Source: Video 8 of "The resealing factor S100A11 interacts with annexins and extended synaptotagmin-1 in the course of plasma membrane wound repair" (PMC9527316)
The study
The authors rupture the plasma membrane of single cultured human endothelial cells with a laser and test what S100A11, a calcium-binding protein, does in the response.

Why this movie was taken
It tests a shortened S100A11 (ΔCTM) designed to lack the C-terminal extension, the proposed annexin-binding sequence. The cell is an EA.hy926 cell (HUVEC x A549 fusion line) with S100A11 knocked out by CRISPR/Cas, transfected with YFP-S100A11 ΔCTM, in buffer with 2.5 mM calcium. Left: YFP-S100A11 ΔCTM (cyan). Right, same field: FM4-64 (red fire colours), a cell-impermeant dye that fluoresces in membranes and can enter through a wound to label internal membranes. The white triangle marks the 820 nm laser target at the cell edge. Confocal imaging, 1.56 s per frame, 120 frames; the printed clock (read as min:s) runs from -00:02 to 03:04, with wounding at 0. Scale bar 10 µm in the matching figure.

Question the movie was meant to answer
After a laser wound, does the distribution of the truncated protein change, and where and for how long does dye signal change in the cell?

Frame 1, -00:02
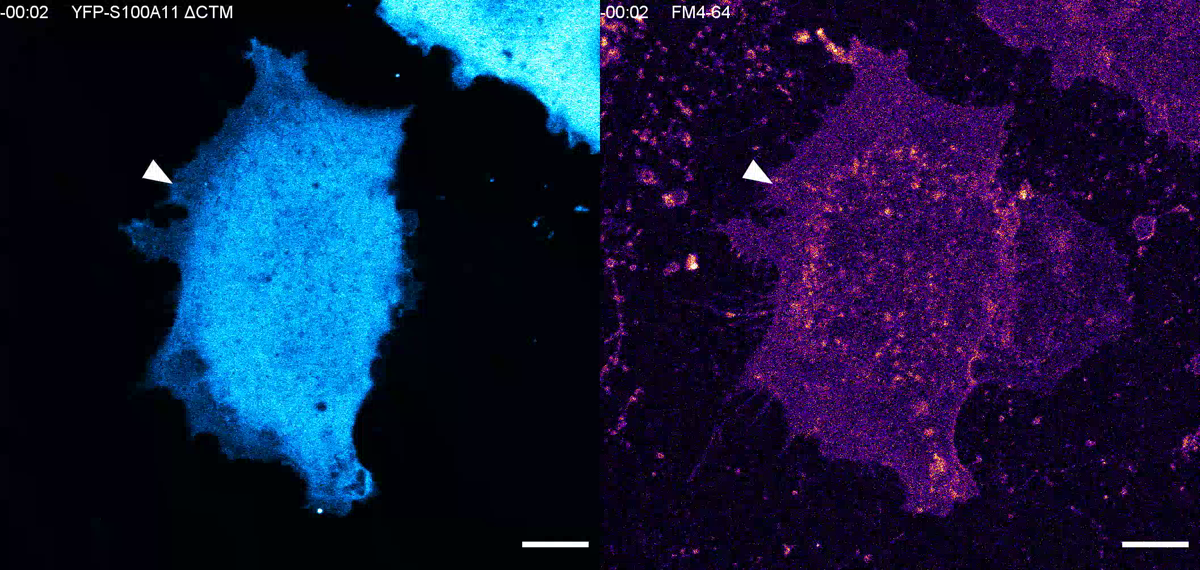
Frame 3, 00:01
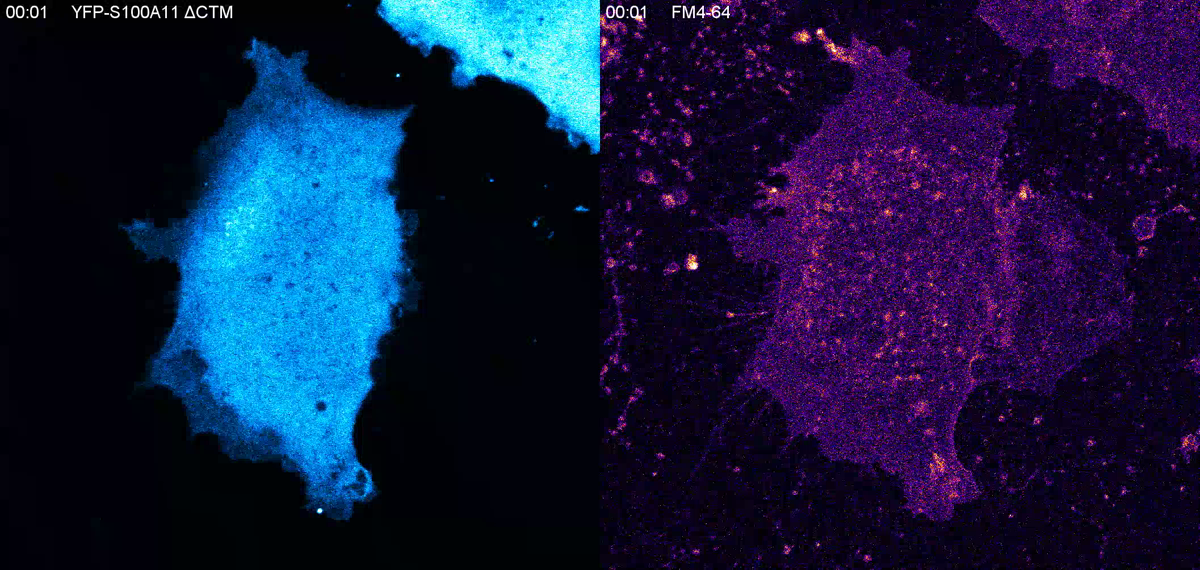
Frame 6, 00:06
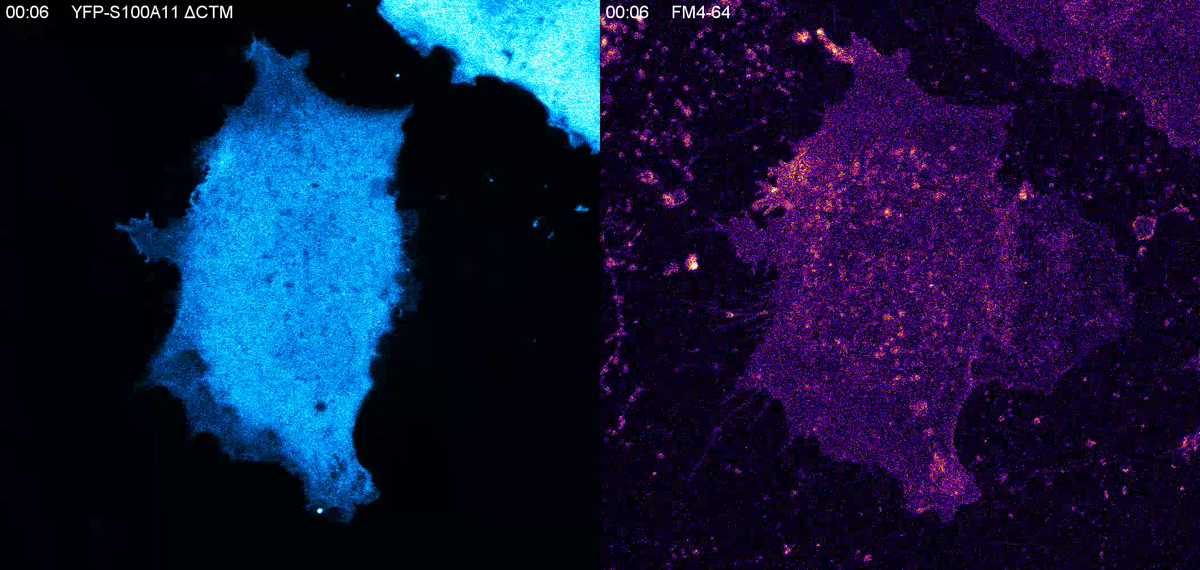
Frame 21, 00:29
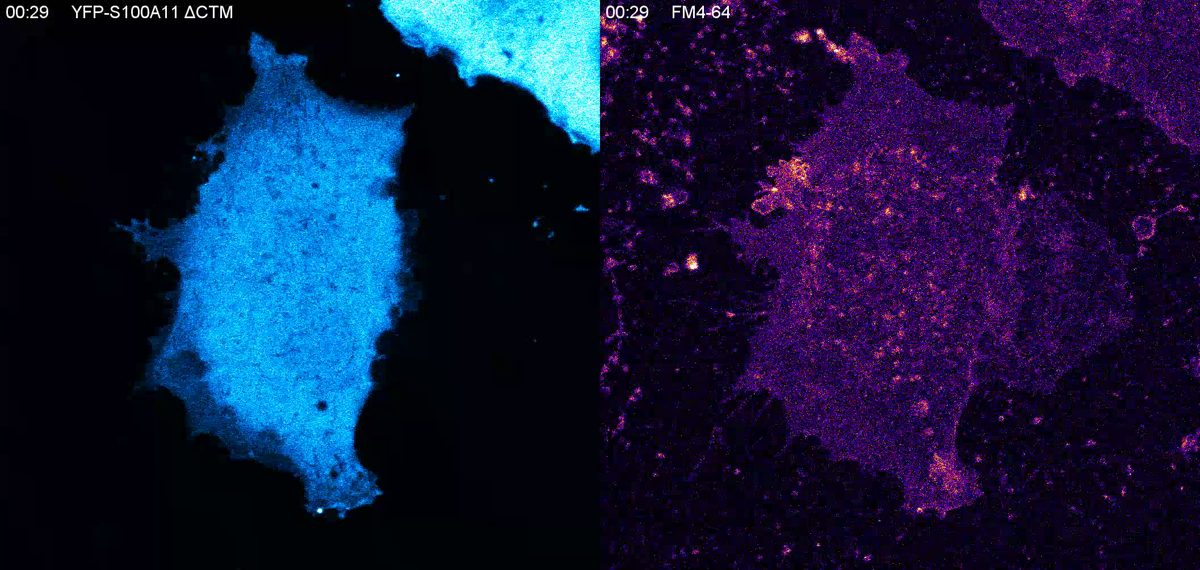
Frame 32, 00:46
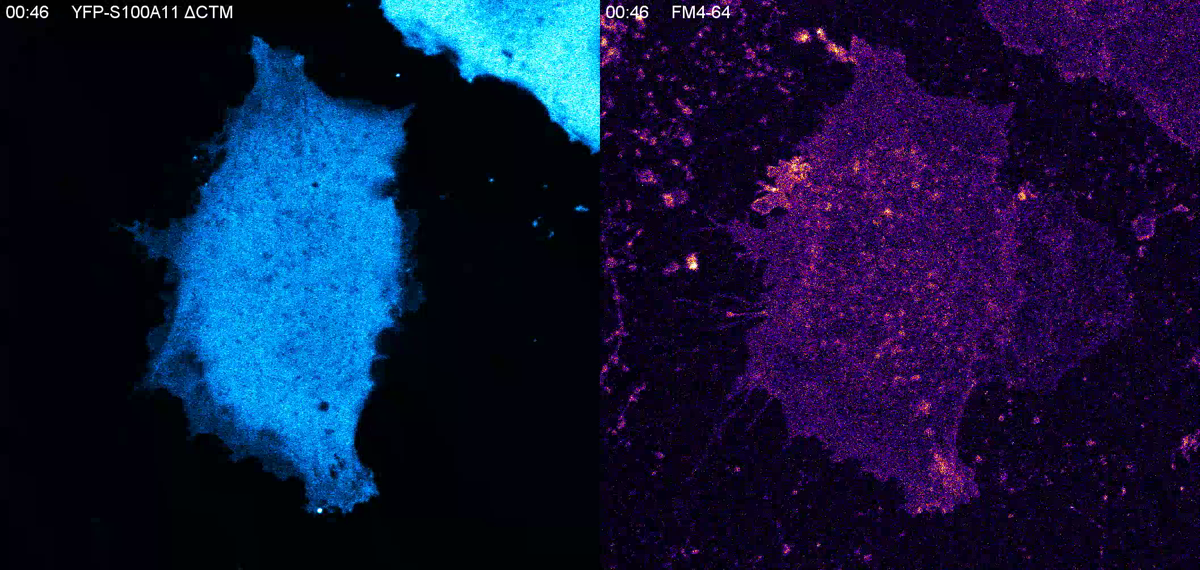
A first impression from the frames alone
Truncated S100A11 responds far from the hole first, and the response zone then moves back toward the wound. Seen: YFP-S100A11 ΔCTM first brightens about 12 µm inward, is a band parallel to the wounded side by 00:03, and is next enriched at the wound at 00:06–00:07. A simple recruitment front would start at the hole and move inward. Known: calcium is highest at the hole and falls with distance. Inference: the protein may respond within an intermediate calcium window, so the zone retreats toward the source as calcium falls during sealing. Alternatively there may be two binding partners, a deep cortical one and a later one at damaged membrane. The shortened protein does this without the proposed annexin-binding extension.

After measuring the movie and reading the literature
Repair protein gathers inland, then at the wound
In one cell wounded by laser at its edge, shortened S100A11 first appears enriched about 13 micrometres inside the cell and within about 3 seconds is enriched next to the wound instead; full-length S100A11 shifts the same way in three of three other movies, and the authors already report such recruitment as wave-like.

What is not tested comes first: calcium was not imaged together with S100A11, no faster recording exists, and only one cell with the truncated protein is available. The cause of the movement is therefore inferred.

What is seen is solid for that cell. Shortened S100A11 is most enriched about 13 um from the laser target at 1.6 and 3.1 s, and the centre of the excess reaches 7.1 um by 6.2 s. The 10-15 um ring rises to 1.29 and declines while the 5-7 um ring goes from 0.71-0.77 to 1.58. Moving the assumed wound point by 2 um changes the starting distance (11.4-14.7 um) but not the inward shift of 5.3-6.3 um. Pre-wound variation is 0-2%, the neighbour is flat and FM4-64 shows no matching band.

The same direction of movement appears in 3 of 3 full-length movies, one cell each: clearly in Videos 11 and 12, weakly in Video 5. It is absent in the calcium mutant (no excess) and in the ANXA2 cell (no inward shift). The latter is an imperfect contrast because resealing fails in that condition.

Three measurements narrow the claim. The calcium mutant also dims near the hole (0.76 at 5-7 um), so the dark zone is partly bleaching or leakage (inference). The step in the main movie is almost one frame long, so two patches cannot be excluded there; gradual retreat is seen in Video 11. Video 12 is an E-Syt1/2 knockdown, in which the paper shows poor resealing, yet its zone retreats within seconds, which argues against sealing as the only driver.

The simplest account is reversible calcium-dependent association over the region reached by the influx, contracting as calcium falls (about 50%). A calcium window or successive partners (about 20% each) are not excluded. The authors favour E-Syt1 followed by ANXA2, but ANXA2 fits poorly for a mutant with compromised annexin binding.

The source paper already contains the result in substance. It calls the recruitment wave-like and proposes lateral movement toward the wound. Fig 5A prints this cell with its inland band, and Fig 5B plots an early dip and later peak near the wound. The nearest other paper opened, PMC8877144, describes an annexin A4 wave starting about 20 um away. What remains new is a distance measurement in one cell. The finding is real but ordinary for this system.

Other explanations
1. Intermediate-calcium window (first reader): 20%. For: after a rough correction with the mutant's loss, ΔCTM is about 0.93 at 5-7 um but 1.26 at 10-15 um at 1.6 s, so an inland preference remains in this one cell (cells not matched for wound size). Against: 5-7 um is already above 1 in full-length Video 5 at 1.6 s. No calcium data.
2. Successive binding partners (the authors' model: E-Syt1 at ER contacts, then ANXA2): 20%. For: one-frame step in the main movie; Fig 7C shows recruitment strongly reduced without E-Syt1/2 (n = 40). Against: ΔCTM has significantly compromised annexin binding, and the knockdown cell in Video 12 still shows inland-to-wound movement (1 cell).
3. Focus, thickness or bulk flow: 5%. Against: no matching FM4-64 band, flat neighbour, no band in the calcium mutant; in Fig 6A mApple-S100A11 forms a band without an obvious change in co-expressed GFP (by eye).
4. Other, including lateral transport of membrane-bound protein: 5%.
Raster timing is unlikely: the band persists in two frames and the retreat occurs for differently placed wounds.

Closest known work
PMC9527316 (source, opened): same wave-like translocation and the same cell in Fig 5A. Left as new: only the distance-time measurement, and pointing out the inland start for ΔCTM.
PMC8877144 (nearest other paper, opened): ANXA4-GFP recruitment 'started far away (around 20 um)' from laser damage and propagated as a wave to the disruption; it proposes that calcium sensitivity sets the distance and says the driving force is unknown. Same geometry and idea; differs in protein, in cell type (human myotubes) and in slower timing.
PMC7895973 (opened): calcium timing and depth after laser damage in MCF7 cells; no S100A11.
PMC10161044 (opened): HUVEC laser assay with R-GECO calcium wave; follows endosomes.
Koerdt and Gerke 2017 and Ashraf and Gerke 2021, cited for earlier waves, were not found and not read.

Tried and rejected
- Focus or thickness: FM4-64 and neighbour flat.
- Bleaching or leakage alone: near-wound loss but no inland excess in the calcium mutant (1 cell).
- Unique to the truncation: rejected, 3 of 3 full-length movies shift inward.
- My earlier contrast that ANXA2 spreads strongly outward is weakened: its centroid reached 12.6 um only by 21.8 s, and restricted to 4-20 um it moves outward by just 0.3-1.0 um by 10.9 s. Safe statement: no inward shift in that cell. In this condition resealing fails (Fig 4F), so it is not a clean protein-specific control.
- Frame 1 near the wound contains the printed triangle, so frame 2 was the baseline. Rings nearest the hole lose cell area and were not used. First script failed on a missing module.

